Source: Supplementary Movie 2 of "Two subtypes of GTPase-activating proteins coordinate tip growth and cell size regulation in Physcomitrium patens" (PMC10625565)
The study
The authors tag, delete and overexpress regulators of the ROP GTPases in moss protonemata, filaments whose end cells elongate by tip growth, and examine cell growth and shape. RopGEFs activate ROPs; RopGAPs inactivate them.

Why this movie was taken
It is part of the basic description of where these regulators sit in a tip-growing caulonema cell, with no mutation or treatment described for it. Endogenous PpRopGAP1 is fused to mNeonGreen (left panel, green) and endogenous PpRopGEF4 to mCherry (middle panel, magenta); the right panel is the merge. The paper's methods describe spinning-disk confocal imaging. Images are 2 min apart and the printed clock runs from 0 to 180 min. Scale bar 10 µm. The round bodies deeper in the cell are not labelled.

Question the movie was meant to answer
Where is each of the two proteins in the growing cell, how do their distributions compare, and does either distribution or its intensity change over time?

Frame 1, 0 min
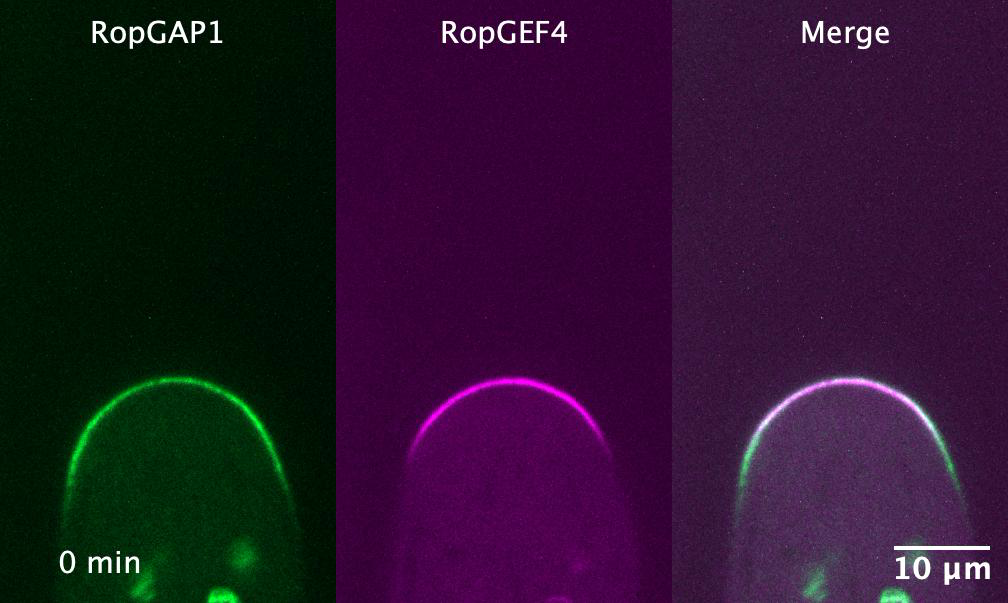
The end cell of a moss protonema elongates only at its dome, where secretory vesicles deliver membrane and wall material while the flanks stiffen into a cylinder. In tip-growing plant cells generally, ROP GTPases at the apical plasma membrane mark that site and direct actin and exocytosis to it. RopGEFs load ROP with GTP, switching it on. RopGAPs speed GTP hydrolysis, switching it off, so the extent of the active patch should depend on where the two meet.

This cell is already polarised for both regulators. RopGEF4 forms a compact cap, strongest over the apex and fading at the shoulders. RopGAP1 lines the same membrane but reaches further down the flanks, and looks slightly stronger on the shoulders than at the very tip. The activator and inactivator therefore overlap at the apex, with a GAP-rich border behind it. That border probably keeps active ROP from spreading sideways, although ROP activity itself is not reported here. Both proteins also give a faint, diffuse cytoplasmic signal, consistent with a soluble pool that could exchange with the membrane. The unlabelled round bodies behind the dome are probably autofluorescent chloroplasts.

A single frame cannot show growth; the next three hours will test whether this nested arrangement travels with the tip and whether its intensity holds steady or fluctuates.

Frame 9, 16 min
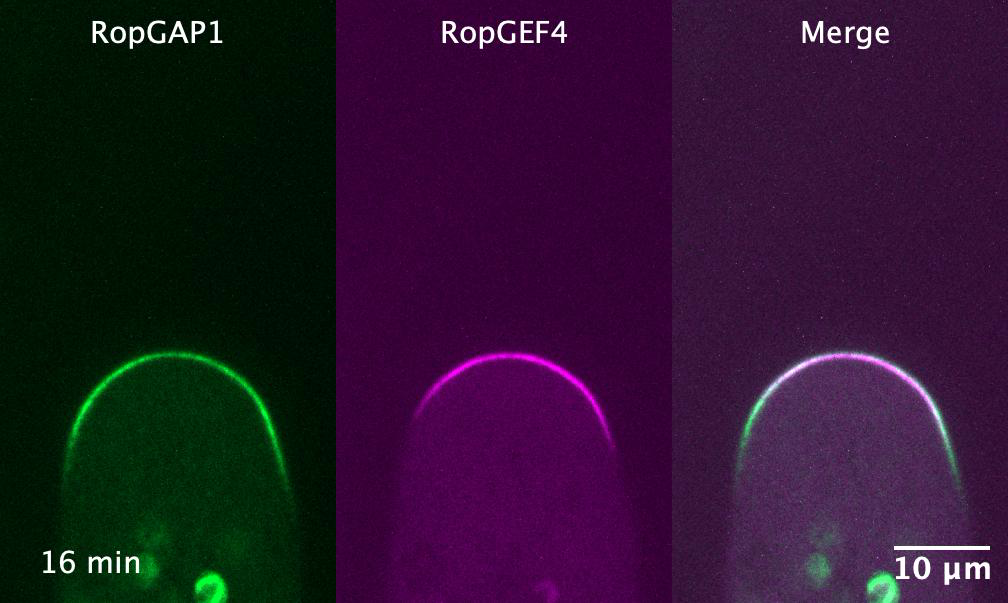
The cell is elongating, and both regulators move forward with its dome. The apex advances about 2.6 µm in 16 min, roughly 10 µm per hour, while the flanks stay about the same width, as expected of tip growth.

The nested pair also slides sideways around the dome. RopGEF4 remains the shorter cap, but extends down the right flank from about 8 to 9.5–10 µm behind the apex and draws back on the left from about 8.5 to 6.5 µm. RopGAP1 shifts the same way, losing about 1.5 µm of reach on the left and gaining about 2.5 µm on the right. On the left, membrane that lay in its zone at the start has therefore lost the signal as it became flank, while the right margin has hardly moved along the wall. RopGAP1 must leave at the rear and load at the front, probably by exchange with the cytoplasm or by endocytic recycling; the movie cannot separate these.

That both shift together suggests RopGAP1 follows RopGEF4 or a cue they share. If the lean persists, it could bias ROP activation and steer growth; the dome shows no clear bend yet, so it may be a fluctuation. Neither protein shows a clear, sustained change in intensity.

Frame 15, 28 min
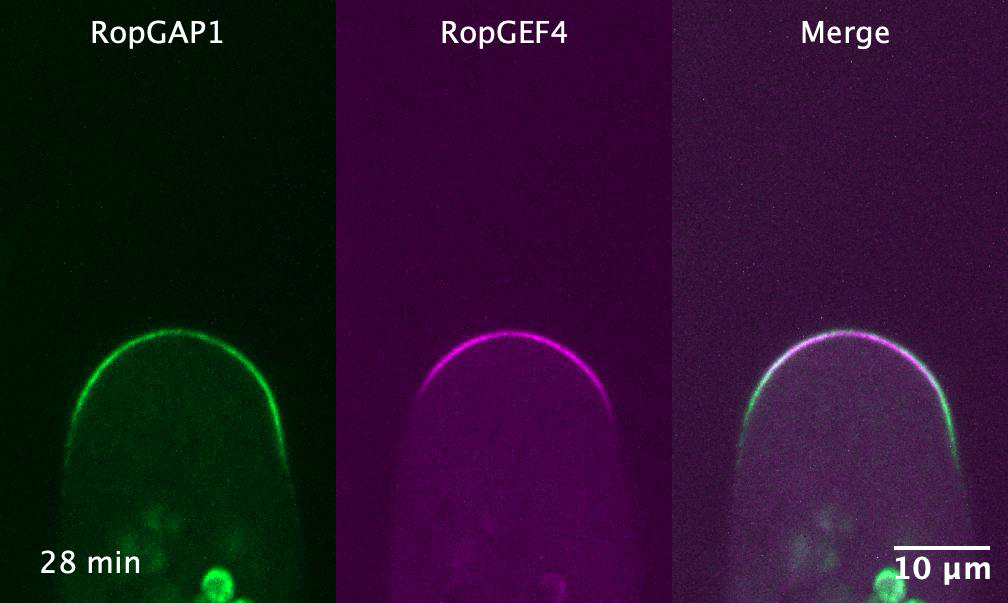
The cell keeps elongating, and the nested regulators travel with it while RopGEF4 starts to recentre. The apex gains about 2.4 µm in 12 min, near 12 µm per hour and close to the earlier rate, without obvious widening or bending.

RopGEF4 has lost roughly half of its lean to the right: its right margin draws back from about 9.5–10 to 8.5–9 µm behind the apex, while the left stays near 7 µm. RopGAP1 has not followed. Its right margin still lengthens, by about 1 µm, leaving a longer RopGAP1-only stretch there. RopGAP1 may therefore respond to RopGEF4 with a delay of some minutes, as it might if it were drawn in by active ROP; loss of RopGEF4 could reflect faster release from the membrane or local feedback from ROP activity. None of these is measured. The retreat makes the earlier asymmetry look more like a fluctuation than a fixed steering cue.

Both proteins dim by about a fifth in one step between 20 and 22 min, at the membrane and in the cytoplasm together, and then hold steady. That argues against a shift from membrane to cytosol and against gradual bleaching; a change in illumination or detection is likelier. Growth continues regardless.

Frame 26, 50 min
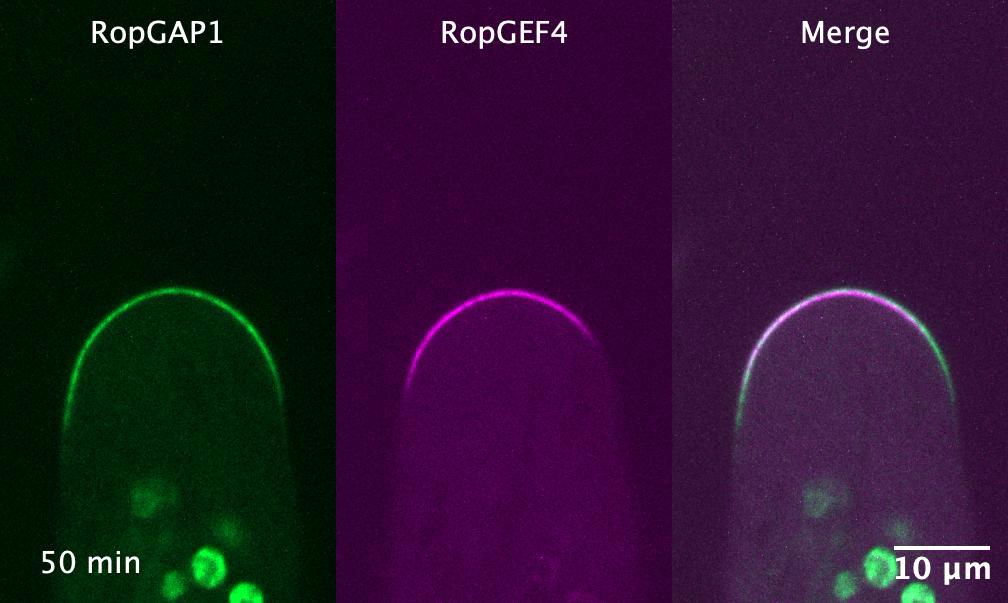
The cap of polarity regulators is sliding sideways around the growing dome, now to the left. RopGEF4 passes through a centred state at about 32 min, then gradually extends down the left shoulder to about 11 µm behind the apex and withdraws on the right to about 5.5 µm, the reverse of its tilt at 16 min. RopGAP1 shifts the same way some minutes later, becoming even at about 36 min; by 50 min its right flank ends near 12 µm and its left near 16 µm. RopGEF4 still lies within the wider RopGAP1 zone.

Their joint shift, with RopGAP1 trailing, suggests coupling. RopGEF4 may raise ROP activity locally and active ROP may then draw in RopGAP1, or both may follow a shared membrane or cytoskeletal cue with different delays. A slight tilt of the tip through the focal plane could add to the lopsidedness, though the membrane line stays equally sharp.

The apex gains about 4.3 µm in 22 min, still near 11–12 µm per hour, without a clear bend. Neither protein dims further, and both rise by about 15–20% at the very apex after 28 min, so continuous bleaching does not explain the earlier drop.

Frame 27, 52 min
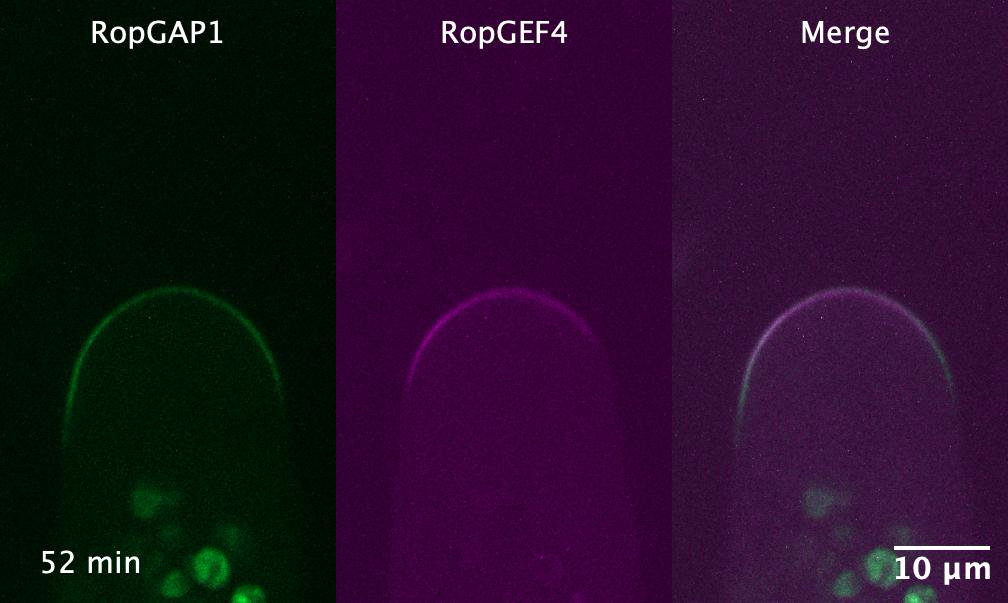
The polarity cap keeps its arrangement while its fluorescence drops abruptly, so this probably isn't the cell dismantling its growth site. RopGAP1 and RopGEF4 both dim at the membrane within 2 min. If they had simply been released, the cytoplasm should brighten or at least hold steady, but it darkens too. The unlabelled bodies behind the dome also fade, and regulation of ROP proteins would not explain that. A focus or illumination change is the likelier cause; the slightly softer membrane line favours focus. This frame alone therefore says little about the amount of either protein at the membrane.

Their distributions are still readable. RopGEF4 remains nested within RopGAP1, and both still extend further down the left flank than the right, so the sideways tilt persists. The apex advances little, if at all, less than the roughly 0.4 µm expected from the earlier rate, but two minutes is too short to tell a pause from a small shift in position or focus.

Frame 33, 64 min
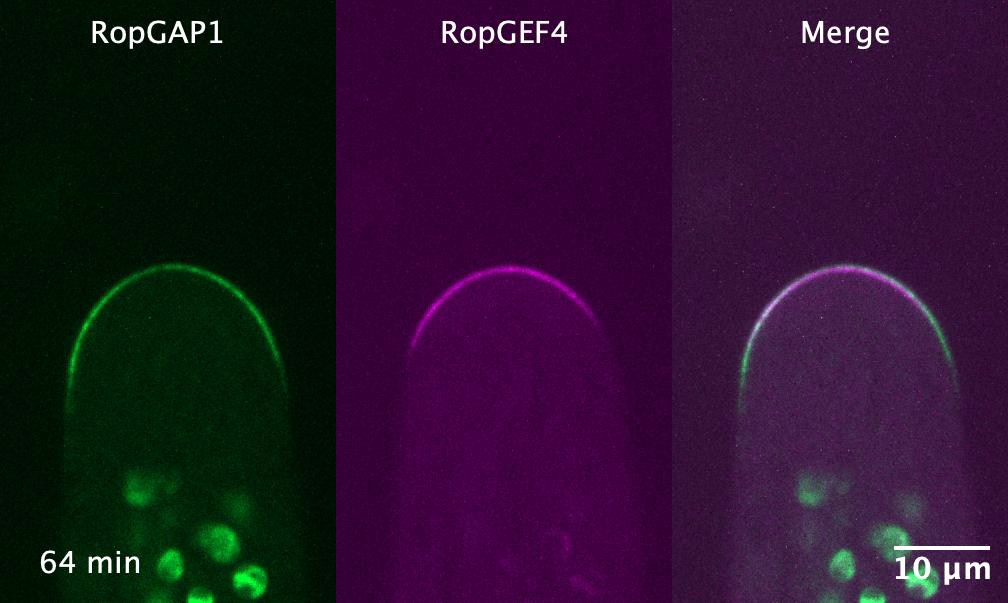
The cell starts to recentre its growth site while it keeps elongating. RopGEF4 withdraws from the left flank, its lower end moving from about 11 to 9.5 µm behind the apex, and becomes strongest over the dome; its right margin stays near 6 µm, so most of the left lean remains. RopGAP1 has barely begun to follow: it still ends near 15 µm on the left and 12.5–13 µm on the right. RopGEF4 again moves first, as it would if RopGAP1 responded to it through active ROP, though that remains a guess.

The fluorescence returns gradually rather than at once. The membrane line sharpens again over the first 10 min, the cytoplasm and unlabelled bodies recover most of their signal by about 60–64 min, and the membrane signal of each protein is still only about 70–75% of its 50 min level at 64 min. The shared recovery with resharpening supports a focus change at 52 min over a loss of protein, but it also means that RopGEF4's brightening at the apex cannot be read as real concentration.

The apex gains about 2.3 µm, still near 11 µm per hour on average, with more of the advance after 58 min.

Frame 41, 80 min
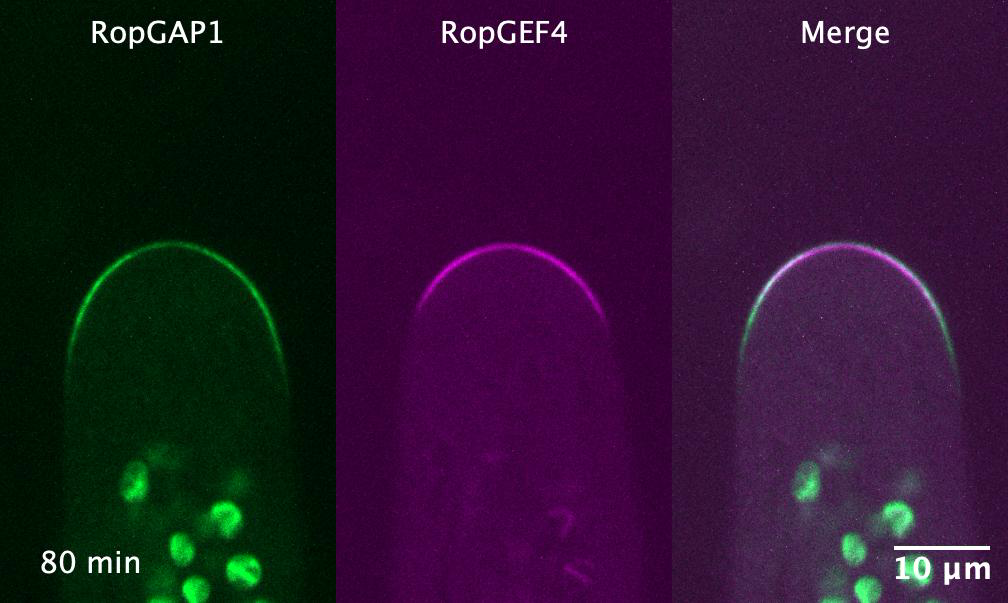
The cell finishes recentring its growth site, and RopGEF4 now overshoots very slightly to the other side. Its cap draws back on the left from about 9.5 to 7.5 µm behind the apex and lengthens on the right from about 6 to 8 µm. RopGAP1 now follows in the same direction, losing about 1 µm of reach on the left and gaining about 2 µm on the right, so its two flanks nearly match. This repeated joint shift strengthens the case for coupling. A cap that wanders and returns suggests feedback that tolerates small displacements, although focus could still contribute.

The amount of RopGEF4 at the apex also changes. It rises until about 70–72 min, at least partly because the earlier dimming is still recovering, then falls by about a fifth by 80 min although the cytoplasm and the sharpness of the membrane stay nearly constant. RopGAP1 weakens at the very apex too, but not on its shoulders, so the GAP-rich border becomes clearer. Local release of both from the apical membrane could explain this; the cause is not visible.

The apex gains about 2.4 µm, near 9 µm per hour, with little advance before 66 min. Most of the probable chloroplasts follow it. Faint hooked signals in the RopGEF4 channel coincide with them, so they are probably autofluorescence rather than an internal RopGEF4 pool.

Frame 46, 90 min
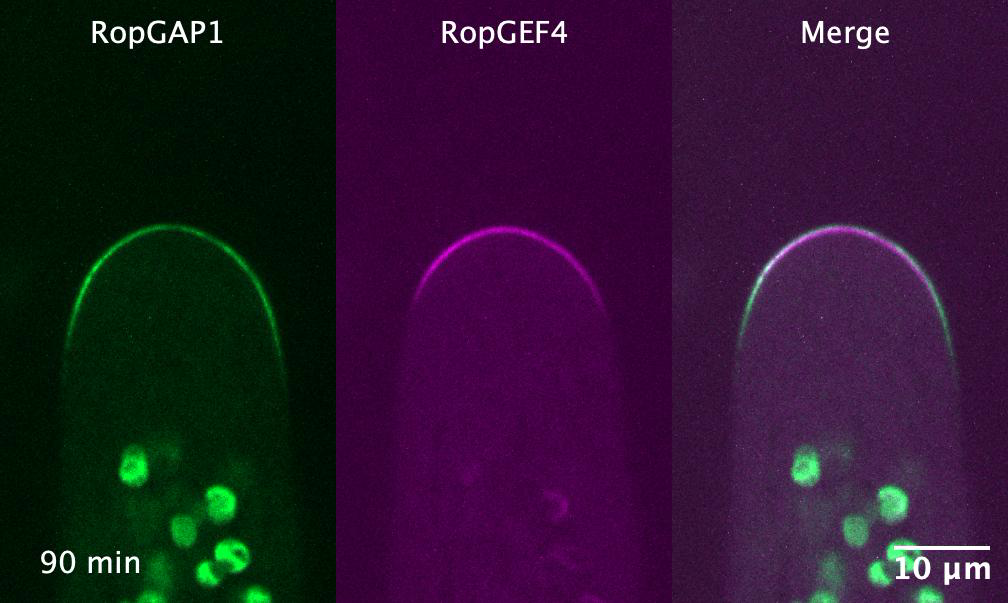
The cell settles into steady elongation with RopGEF4 nearly centred. The apex gains about 1.8 µm in 10 min, near 11 µm per hour, almost all of it after 82 min, while the dome keeps its width and direction.

RopGEF4 still peaks over the dome inside the RopGAP1 zone, and its slight overshoot to the right disappears: it now ends about 8 µm behind the apex on both sides. RopGAP1 goes the other way, losing about half a micrometre on the left and gaining about 1 µm on the right, so it leans right only after RopGEF4's own rightward lean has gone. That is what a delayed response to RopGEF4 would give, though the shifts are small and focus could affect such faint margins. The wandering cap has reached a calmer phase, as feedback recentring would predict.

RopGEF4's total membrane signal slips by a further tenth or so, mainly at its margins. RopGAP1's dip at the apex becomes shallower, so the sharper GAP border I noted at 80 min was transient. The probable chloroplasts advance with the tip, and the hooked signals move with them, further supporting autofluorescence.

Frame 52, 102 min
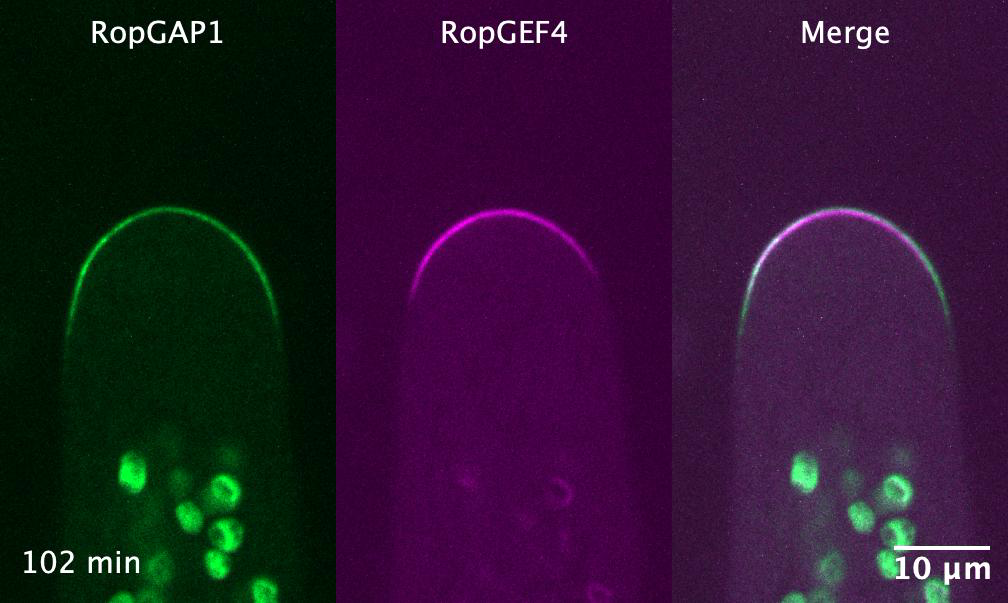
The growth site starts to wander again, and the cell loads more RopGEF4 onto its apical membrane. RopGEF4 first retreats on the right, from about 8 to 7 µm behind the apex by 96 min, and then lengthens down the left shoulder, mostly after 98 min, leaving it near 9.5 µm on the left and 6 µm on the right. RopGAP1 follows mainly by losing about 2 µm of reach on the right flank, with a smaller gain on the left, while still enclosing RopGEF4. The cap has now leaned right, left, very slightly right and left again, a pattern that would fit feedback that recentres with a delay and overshoots. A changing focal plane remains an alternative.

RopGEF4's membrane signal rises by about a fifth over the apex and left shoulder, while RopGAP1 rises only slightly and neither the cytoplasm nor the sharpness of the membrane line changes. A change in illumination or focus should affect both proteins, so this probably reflects extra RopGEF4 recruitment.

The apex gains about 1.8 µm, near 9 µm per hour, mostly after 92 min, and does not visibly bend. Most of the probable chloroplasts advance, but the foremost left one lags, so they do not follow the tip as a rigid group.

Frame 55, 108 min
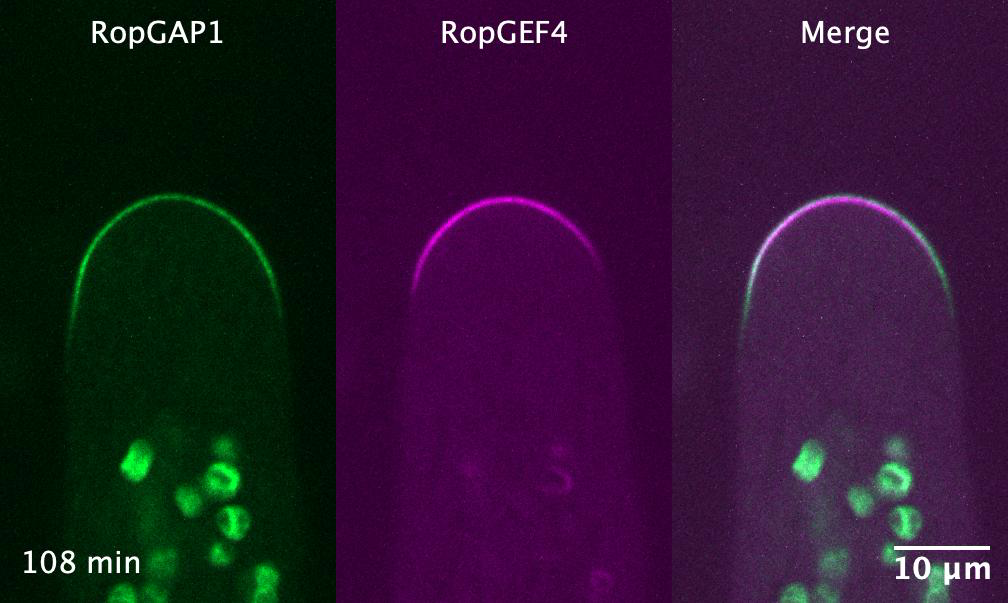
The cell keeps elongating with its growth site still tilted to the left, so an off-centre cap does not slow the tip. The apex advances about 1.3 µm in 6 min, spread across the interval. That is near 13 µm per hour, slightly above earlier averages, but the interval is too short to call an acceleration.

RopGEF4 lengthens a little further on the left, to about 10 µm behind the apex, and still ends near 6 µm on the right, inside a wider RopGAP1 zone that barely changes relative to the tip. The lean is therefore still growing slightly on the RopGEF4 side, with no sign of recentring, and the dome has not visibly bent toward it. Wall expansion probably averages over a longer period than 6 min. RopGEF4's membrane signal edges up further; RopGAP1's does not.

The lagging chloroplast-like body on the left now moves forward, mostly after 106 min, while another behind the right side appears to rotate. They are probably repositioned individually by the cytoskeleton, so the lag at 102 min was temporary.

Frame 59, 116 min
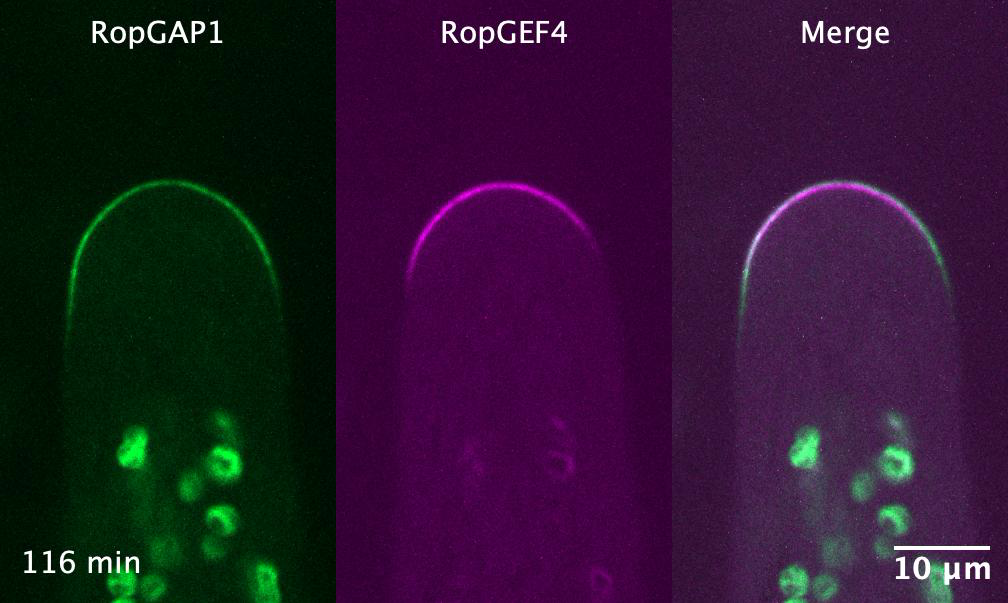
The growth site stays off-centre while the cell elongates, with no clear recentring yet. RopGEF4 reaches about 11 µm behind the apex on the left and about 6 µm on the right, a lean that has now lasted since about 98 min. RopGAP1 follows on the left, where its reach lengthens by about 1–1.5 µm, while its right margin keeps pace with the tip. It thus tilts further only after RopGEF4 has done so, which fits the delayed coupling proposed earlier, though a tilted focal plane could contribute. RopGEF4's membrane signal levels off, with its highest value at about 114 min.

The apex gains about 1.5 µm in 8 min, near 11 µm per hour, without a convincing bend. The faster rate at 108 min was therefore no sustained acceleration.

Most probable chloroplasts advance with the tip, but one on the right mainly moves sideways. Another changes from a hook to a nearly closed ring in both channels, which strengthens the autofluorescence reading over an internal RopGEF4 pool.

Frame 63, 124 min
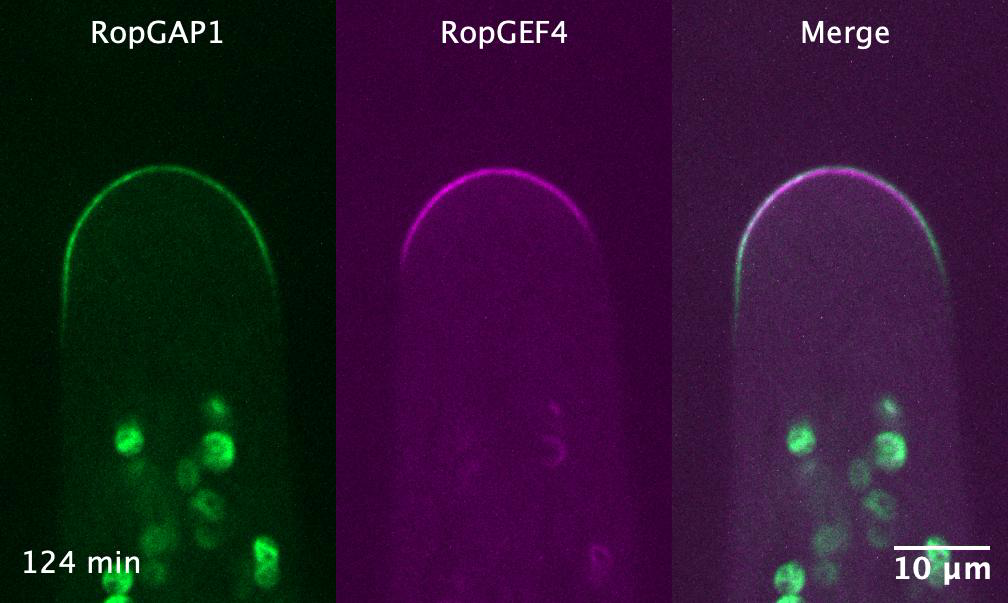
The cell keeps elongating while RopGEF4 begins to leave its apical membrane. RopGEF4's membrane signal falls by about 15% in 8 min, about equally over the apex and more strongly on the left shoulder, while the cytoplasm and the sharpness of the membrane line hold steady and RopGAP1 falls by only a few per cent. Focus or bleaching would hardly pick out one protein, so this is probably real release, ending the rise seen since about 90 min.

The lean persists, but the two regulators again shift out of step. RopGEF4 draws back slightly on the left, to about 10 µm behind the apex, and regains perhaps 1 µm on the right, a possible start of recentring. RopGAP1 instead stays on left flank membrane as the apex moves on, lengthening its reach there by about 1 µm. Slower RopGAP1 release could leave such a trailing edge, though a small focus change could mimic it.

The apex gains about 1.5 µm in 8 min, near 11 µm per hour, almost all after 118 min. It also moves slightly left, but so do the flanks and several probable chloroplasts, so this is not convincing steering.

One chloroplast-like body on the right reverts from ring to hook in the RopGEF4 channel as it advances, probably by rotating or changing depth.

